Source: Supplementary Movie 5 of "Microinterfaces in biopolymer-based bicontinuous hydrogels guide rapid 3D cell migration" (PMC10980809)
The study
The authors mix enzymatically crosslinked gelatin with a guest-host (GH) hyaluronic acid network, aiming for gels with two distinct material domains, and test how gel make-up affects the movement of cells in 3D.

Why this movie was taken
It is part of the comparison of cell behaviour between gels. Spheroids of juvenile bovine meniscal fibrochondrocytes (about 1000 cells each), stained with a deep red membrane dye, were embedded in gels with 5% gelatin and 0, 1 or 3% GH (rows, top to bottom; 0% is gelatin only). Confocal stacks (100 µm deep) were taken hourly over a 72 h culture period; each frame is 1 h. Left column: computer surface rendering of spheroid body and cells. Right column: the spheroid body with the tracks of individual cells as multicoloured lines; tracks under 30 µm or entering from outside the field were removed. The gel is not shown. The meaning of the different surface colours is not stated. Scale bar 100 µm.

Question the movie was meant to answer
Do cells leave the spheroid in each gel, and if so when, how far and along what paths?

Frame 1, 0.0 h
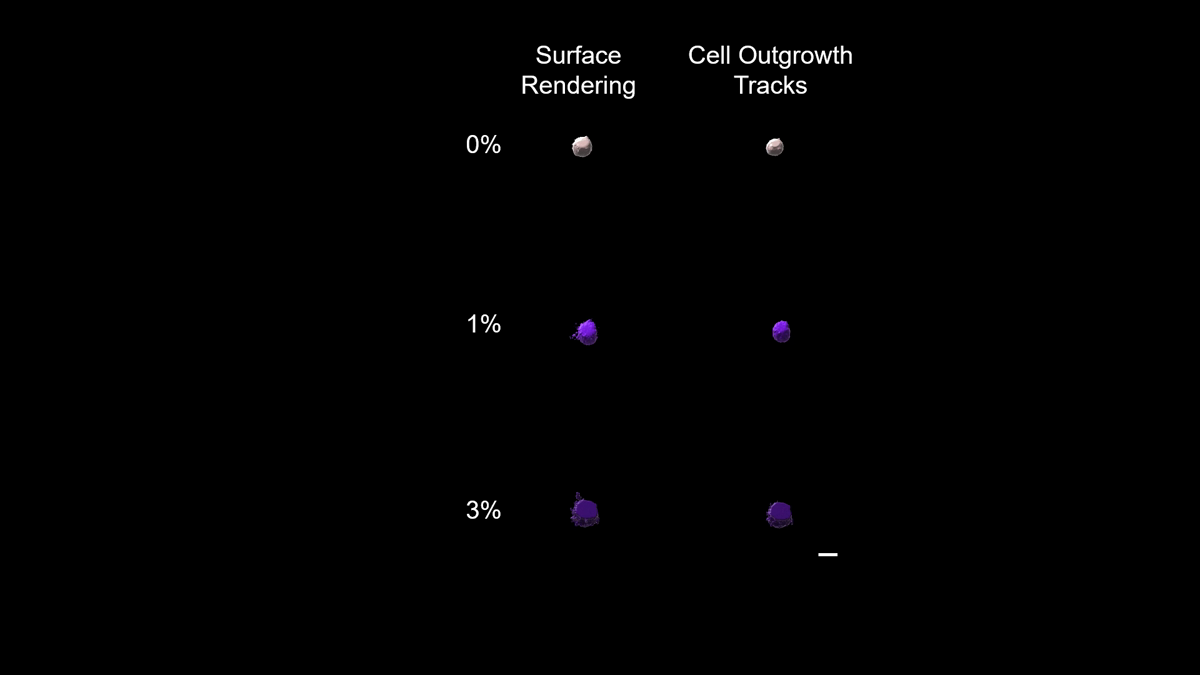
Meniscal fibrochondrocytes, the matrix-making cells of the knee's fibrocartilage, are packed here into spheroids of about 1000 cells, each enclosed in a 3D gel. To leave, a cell must loosen its contacts with neighbours, extend a protrusion, grip the matrix and pull its body and stiff nucleus through. Gelatin offers integrin-binding sites and can be cut by the cells' matrix metalloproteinases, but a dense crosslinked network resists passage. Guest-host hyaluronic acid is held by reversible bonds, so where it separates from gelatin, its domains or their interfaces might yield more easily. Raising GH from 0 to 3% therefore tests whether gel structure, rather than the cells' intrinsic motility, limits escape.

At the start all three cell masses are compact, roughly 100 to 150 µm across, and no cell has an outgrowth track yet. The spheroid in gelatin alone is smooth and rounded, as expected of cohesive cells under cortical tension. In 1% GH, small membrane-stained pieces sit beside one flank, and in 3% GH the margin is ragged with short projections. These could be first protrusions into the gel, but cells or fragments loosened during embedding would look the same; only directed extension over the coming hours would show invasion. The flat face at 3% probably marks the edge of the imaged stack.

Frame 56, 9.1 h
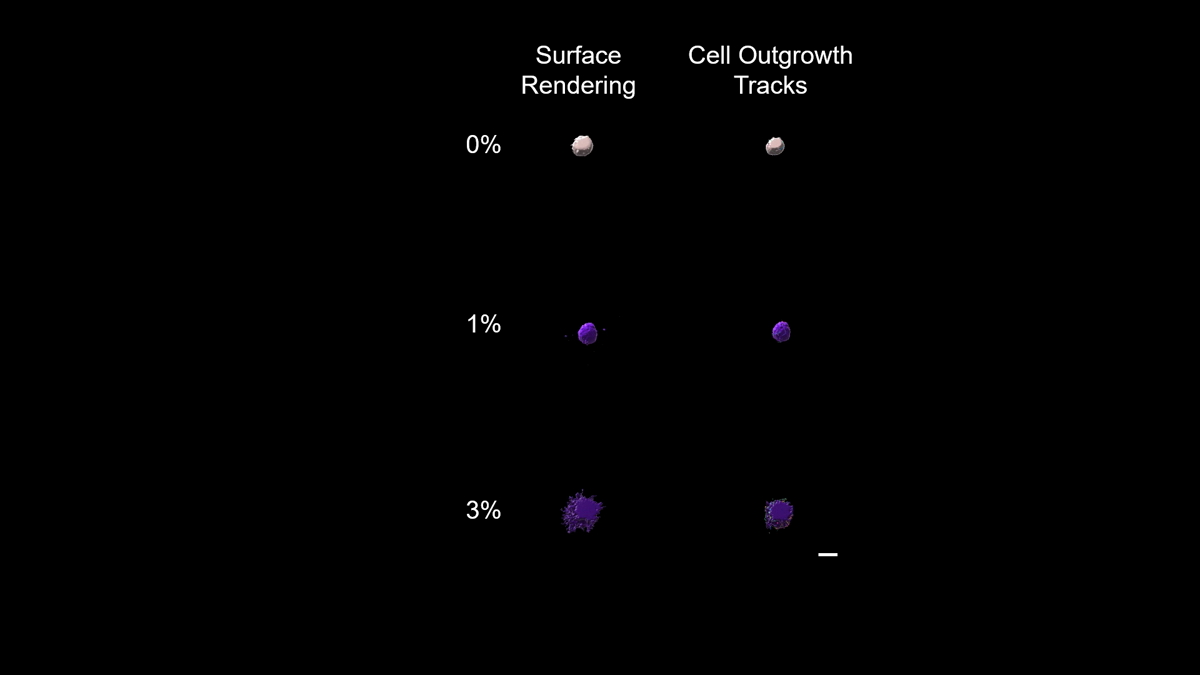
Only the fibrochondrocytes in 3% GH are clearly invading. Their ragged rim has spread outward on most sides, reaching about 215 µm across from roughly 145 µm, while the central body has hardly changed. This points to peripheral cells moving into the gel rather than the whole mass swelling, and nine hours is too short for division to explain much of it. The front advances some 4 µm per hour, a plausible pace for mesenchymal cells. Such an early start suggests these cells find weak or permissive regions nearby, with little need for prolonged matrix digestion, though the unseen gel leaves that a guess. Short tracks mark the rim from about 3 h, but tracks alone do not prove invasion; the widening outline does.

The spheroid in gelatin alone also gains short tracks between about 3 and 9 h, yet they hug its surface and its outline stays compact. Its cells are therefore probably shifting along the margin without entering the gel, although slight rotation of the spheroid could give similar tracks. In 1% GH, the flank pieces vanish within one hourly step, at about 3 h, and the body looks narrower at the same step, so they were probably loose material or a segmentation effect rather than protrusions. The few detached specks there from about 5 h have no tracks and do not establish escape.

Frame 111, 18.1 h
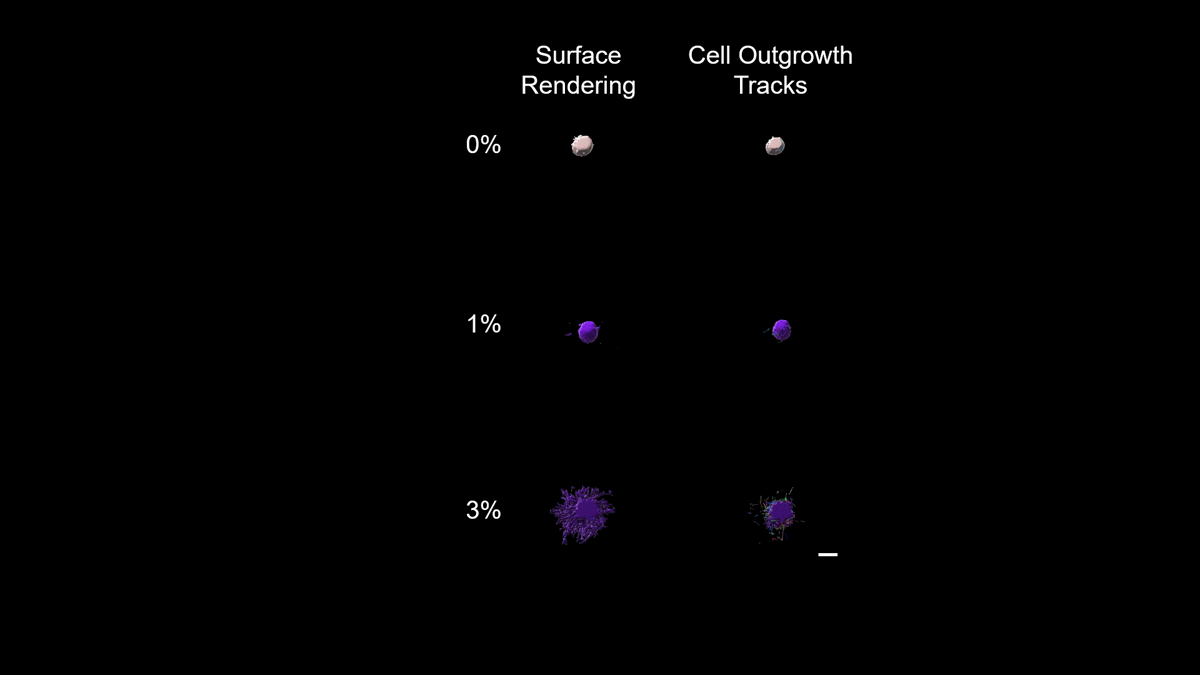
The fibrochondrocytes in 3% GH keep invading steadily, and their fringe has grown from about 215 to about 325 µm across. Each side thus advances roughly 6 µm per hour, with no sign of slowing. The ragged rim has become thin, mostly radial, branching strands, as expected of elongated mesenchymal cells pulling on the matrix. Tracks now point outward on most sides, some separate from the core, so cell bodies as well as protrusions are moving. The core keeps its size, so many cells remain cohesive or have yet to leave. Outward bias could reflect crowding at the rim or a gradient of secreted factors; the movie cannot separate these.

In 1% GH, a small elongated piece and a short track appear beside the flank by 18 h. This is the first credible sign of escape there, late and limited to very few cells. A speck has lain near that spot since about 5 h, however, so a cell loosened at embedding could also be moving. In gelatin alone, the spheroid remains compact. Its tracks multiply but still follow its surface, so its cells probably move without entering the gel.

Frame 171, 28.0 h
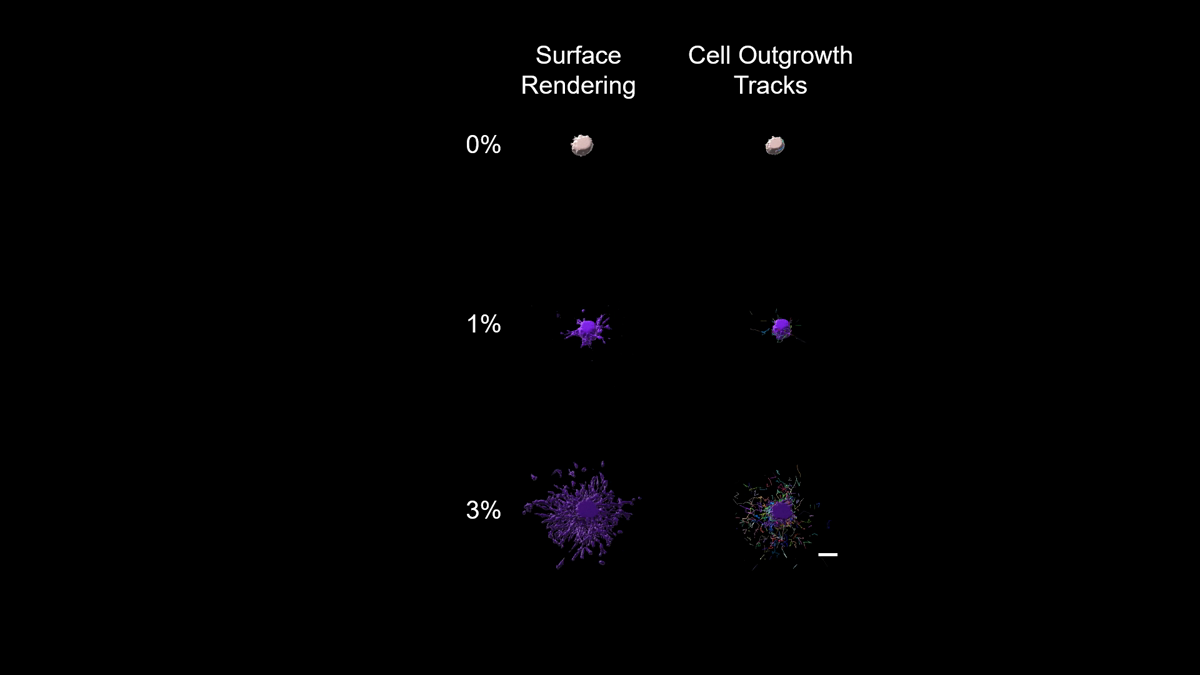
The fibrochondrocytes in 1% GH now start invading, nearly 20 h after those in 3% GH. Their spheroid is nearly smooth at 18 h, bears short projections by 20 h, and between 22 and 24 h sends out strands on several sides, which span about 270 µm by 28 h. A few outward tracks follow, so some cell bodies are leaving behind their protrusions. Such a delay suggests the cells must first digest or remodel the gel, or find scarcer permissive paths; the movie cannot tell which.

In 3% GH, the invasion changes character. From 23 h, leading cells separate from the strands, and by 28 h several lie alone beyond them, suggesting that traction on the matrix now overcomes cell–cell adhesion. The outermost cells span roughly 590 µm, so this edge has advanced about 13 µm per hour, faster than before, perhaps because detached cells move unhindered. The core barely shrinks.

In gelatin alone, cells make only blunt surface bumps that hardly lengthen, and their tracks stay on the spheroid, consistent with confinement.

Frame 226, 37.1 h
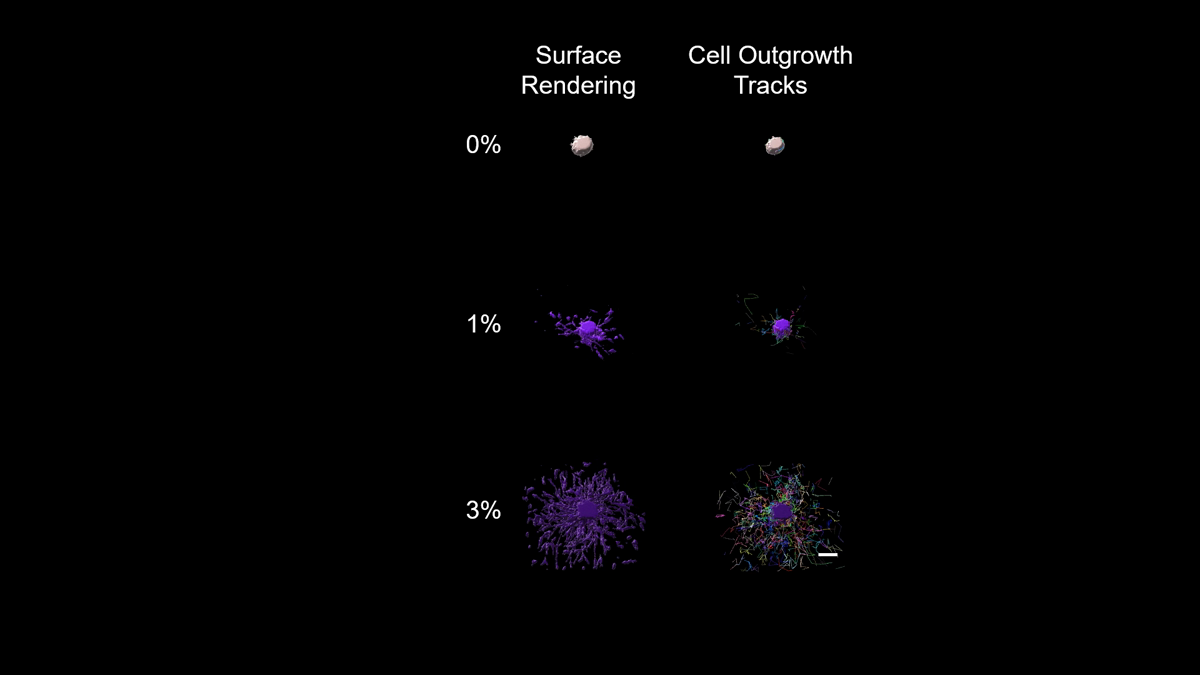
The fibrochondrocytes in 1% GH now begin to disperse as those in 3% GH did from 23 h, about 10 h later. Their strands lengthen, and from 33 to 34 h separate elongated cells appear beyond them, widening the spread from about 270 to 450 µm, or roughly 10 µm per hour on each side. Once under way, the leading cells therefore move faster than the early strands did in 3% GH, so the gels differ more in onset and in the number of cells leaving. In cancer spheroids too, tighter gels delay the onset of invasion (PMC11665421). One outlying cell's track bends sharply, suggesting that local paths can override outward bias. A long strand comes and goes in the rendering, so its length is unreliable.

In 3% GH, cells fill in behind the leaders, and tracks multiply and turn more at the periphery. The core now begins to shrink, its flat exposed face losing about a fifth of its area since 28 h, as expected if it is supplying leavers. The squared outline suggests that cells have reached the field's limits on several sides, so front speed can no longer be judged. Division may also add cells.

In gelatin alone, the cells remain confined.

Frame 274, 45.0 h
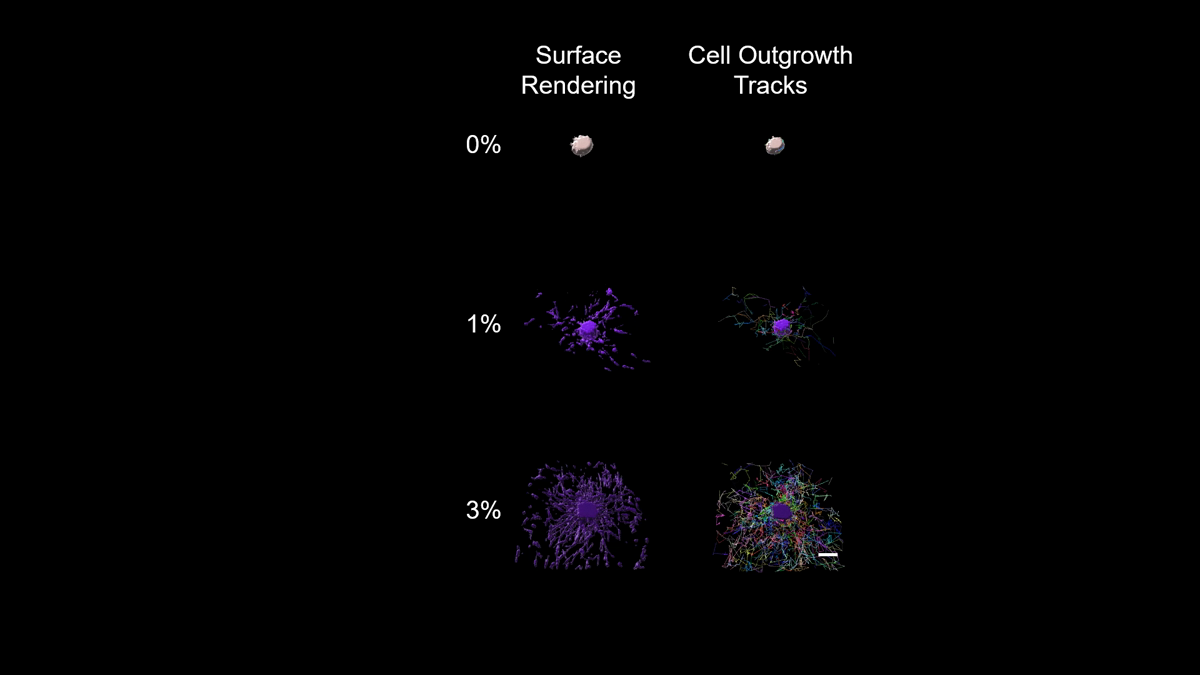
The fibrochondrocytes in 1% GH are now dispersing as individuals. Most strands break up by about 41 h into short, separate, elongated cells, which spread from about 450 to 630 µm across. The leading edge on the farthest-reaching flank gains about 150 µm in 8 h, or nearly 20 µm per hour, faster than before. As in 3% GH, the front speeds up once cells detach, which suggests that cell–cell attachment was part of what held it back. Several cells lie in a loose file on that flank, and may be sharing a path that a leader opened or a permissive seam in the gel. Cells remain far sparser than in 3% GH.

In 3% GH, tracks keep accumulating, but the outer zone thins slightly after about 40 h and isolated cells stand apart from the strands. Cells may be leaving the imaged volume, though dye diluted by division could also lower detection. One flank still advances slightly, so the field's limit had not been reached everywhere at 37 h.

In gelatin alone, cells stay confined, so time alone has not yet allowed escape.

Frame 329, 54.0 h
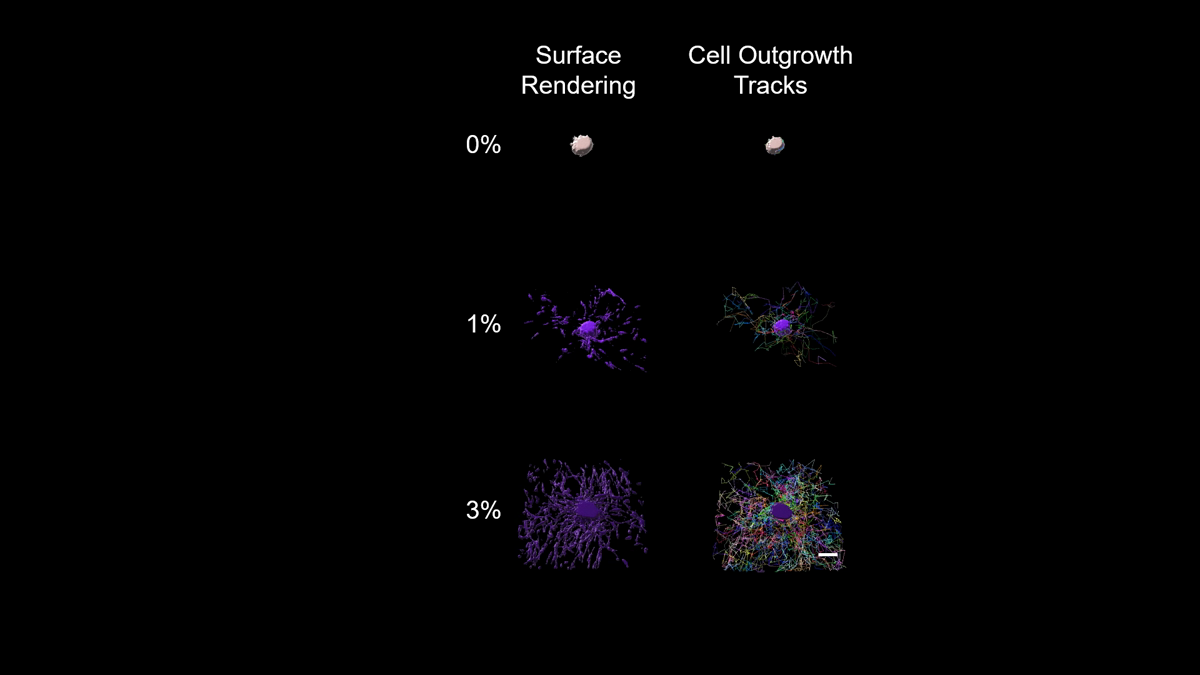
The fibrochondrocytes in 1% GH have moved from expanding their front to populating the gel behind it. Their spread stays at roughly 620 to 650 µm, close to that in 3% GH, and the farthest cell on the leading flank drops out after about 46.5 h. Cells have therefore probably reached the edge of the imaged volume, so a constant width does not mean that migration stopped. Tracks still lengthen and multiply, with sharp turns far from the core, and short cells cluster against one flank as if still leaving.

In 3% GH, elongated cells refill the sparse outer zone by about 51 h and reach the field's limits. This weakens my suggestion at 45 h that dye dilution was hiding cells there; continued supply from the inner strands fits better, perhaps with division. Many cells remain radially aligned, and the persistent core suggests that its cells are not exhausted.

In gelatin alone, small surface bumps still do not become outgrowth, so confinement persists.

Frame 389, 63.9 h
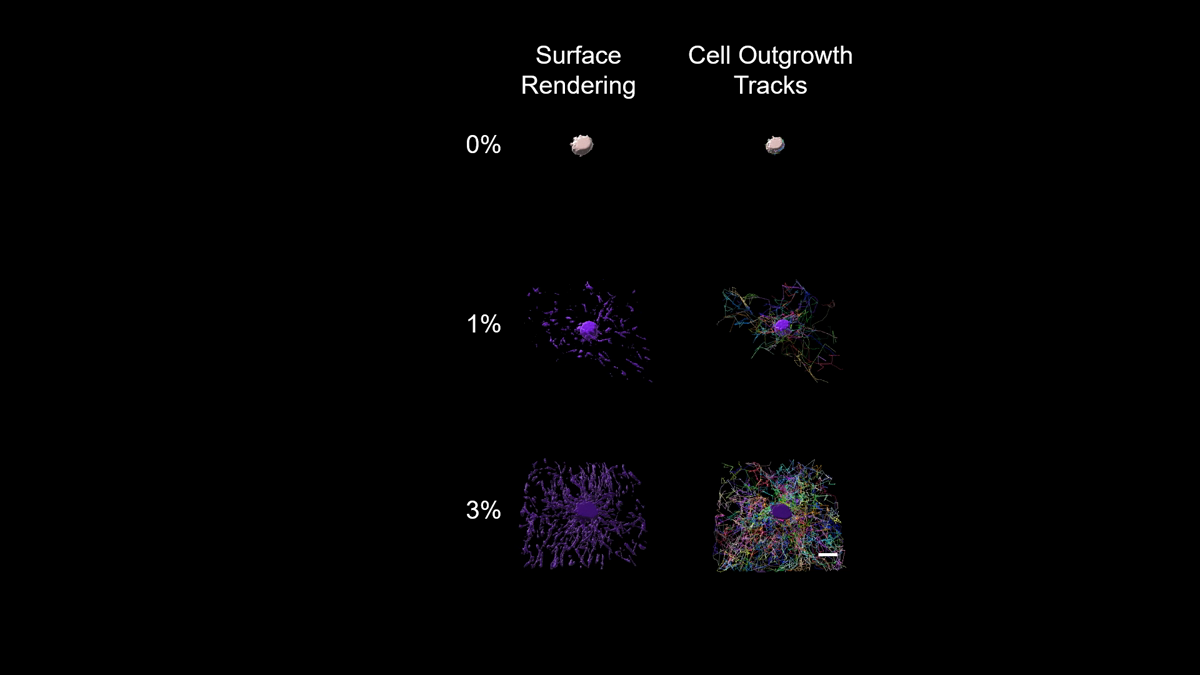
The fibrochondrocytes in 1% GH are still invading along one diagonal flank, where the outermost cells move about 70 µm farther out, or roughly 7 µm per hour. With the lateral limit already reached there, they gain ground toward the corner of the field, where room remains. By 60 to 64 h many cells on that flank lie elongated and roughly parallel, pointing outward, as expected if they share aligned matrix or follow permissive seams. On other flanks cells become sparser, and the cluster against the core thins, so recent leavers are probably moving on without full replacement. Two elongated cells at the front at 56 h look rounded or shortened at 57 h. One appears elongated again near the same place by 58 h, while the other is no longer seen. Such brief rounding could be a pause, a turn or a division; the movie cannot tell which.

In 3% GH, cells keep filling the field with radial alignment around a persistent, somewhat smaller core. A gap about 50 µm wide beside the core stays nearly empty, perhaps a less permissive region of gel, although similar gaps elsewhere open and close.

In gelatin alone, cells remain confined.

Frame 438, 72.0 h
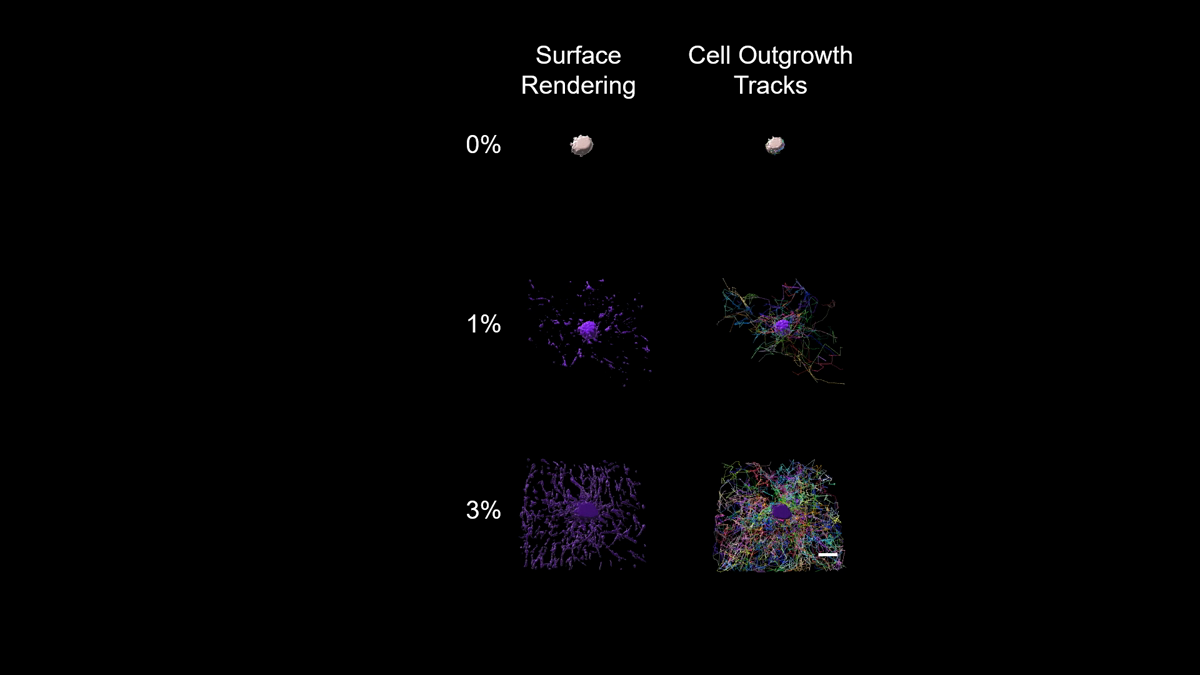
The fibrochondrocytes in 1% GH still push their farthest leaders outward while those behind them seem to shrink. Tracks lengthen by about 50 to 60 µm on two opposite diagonal flanks, toward the corners of the field. The outermost cell on one flank is last seen at about 70 h close to a corner, so it has probably left the imaged volume. Elsewhere on that flank, the outward-pointing parallel cells give way to short or rounded bodies. The number of separate bodies stays near 50 to 60, although their total area outside the core falls by more than a quarter. Rounding, weaker dye signal or fragmented rendering could therefore explain the sparser look as well as cell loss. Close to the core the area falls most, consistent with fewer new leavers.

In 3% GH, cells keep the field well occupied around a smaller but persistent core, though their rendered area also slips by about a tenth. Many align with neighbours, and those at one lateral edge run across the radial direction, perhaps guided by local matrix. The gap beside the core persists.

In gelatin alone, cells remain confined through 72 h. Track segments still hug the spheroid's surface, so the cells may be motile yet unable to enter the gel. Escape thus begins early and abundantly at 3%, late and sparsely at 1%, and not visibly at 0%.

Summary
Meniscal fibrochondrocytes leave a spheroid by loosening contacts with neighbours, extending protrusions, gripping the matrix and squeezing their bodies and nuclei through it. Here the timing and amount of escape varied with gel composition. In gelatin alone, cells made only blunt surface bumps and stayed confined for 72 h, although short tracks along the spheroid's surface from the first hours suggest that they could move. In 1% GH, the spheroid remained nearly smooth, apart from a first possible escape by 18 h, until projections at 20 h became strands by 22–24 h. Separate cells appeared beyond them from 33 h, and sparse individuals spread to about 630 µm across by 45 h. Leaders still gained ground toward the field's corners after 64 h, while the bodies behind them looked smaller. In 3% GH, the rim spread within the first 5 h, radial strands spanned about 325 µm by 18 h, and leaders detached from 23 h. Cells reached the field's limits on several sides by 37 h and kept it well populated afterwards. More GH probably offers weaker or more permissive paths, but the gel is unseen, so digestion, remodelling and adhesion remain possible contributors.

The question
Cells leave in both GH gels but not visibly in gelatin alone (0, 18.1, 37.1 and 72.0 h). Departure starts within about 5 h in 3% GH and mainly after 20 h in 1% GH. Cells travel at least 300 µm from the core in both, and some 1% tracks end more than 400 µm away. Paths are mostly outward, with sharp turns farther out (37.1, 54.0 h). The movie answers clearly whether and when these spheroids release cells, but only partly how far and by what paths: cells reach the imaged limits, tracks under 30 µm are removed, and each gel has one spheroid. It does not show why.

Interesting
First, cells leave as connected strands, then scatter, and the front speeds up in both GH gels. Cancer spheroids can show similar states, from compact through strands to dispersed cells, depending on matrix confinement and cell-made proteases (PMC11665421). Cell–cell adhesion may restrain leaders. I am moderately sure of the sequence, less of the cause; blocking cadherins while imaging junctions and matrix strain would test it.

Second, the 3% core persists despite abundant escape, though its exposed face loses roughly a third of its area after 28 h. Division may partly replace leavers, or dispersed cells may multiply outside. I am confident the core persists but unsure why, partly because the rendering may hide loosening within it. EdU labelling, nuclear counts and blocked proliferation would separate these explanations.

Third, migration is uneven: 1% cells align along a diagonal flank, while a gap of about 50 µm beside the 3% core stays nearly empty. Local gel domains may guide or exclude cells, or early cells may open paths for followers. In the study's Supplementary Movie 4, where gelatin-rich domains are labelled, 1% cells line up with oblique gelatin-poor streaks, and a large gelatin-rich lump in 3% stays largely free of cells. That fits guidance by domains, but the gel around the present spheroids was not shown, so confidence is low. Imaging both gel components alongside cells, with and without protease inhibition, would test this.

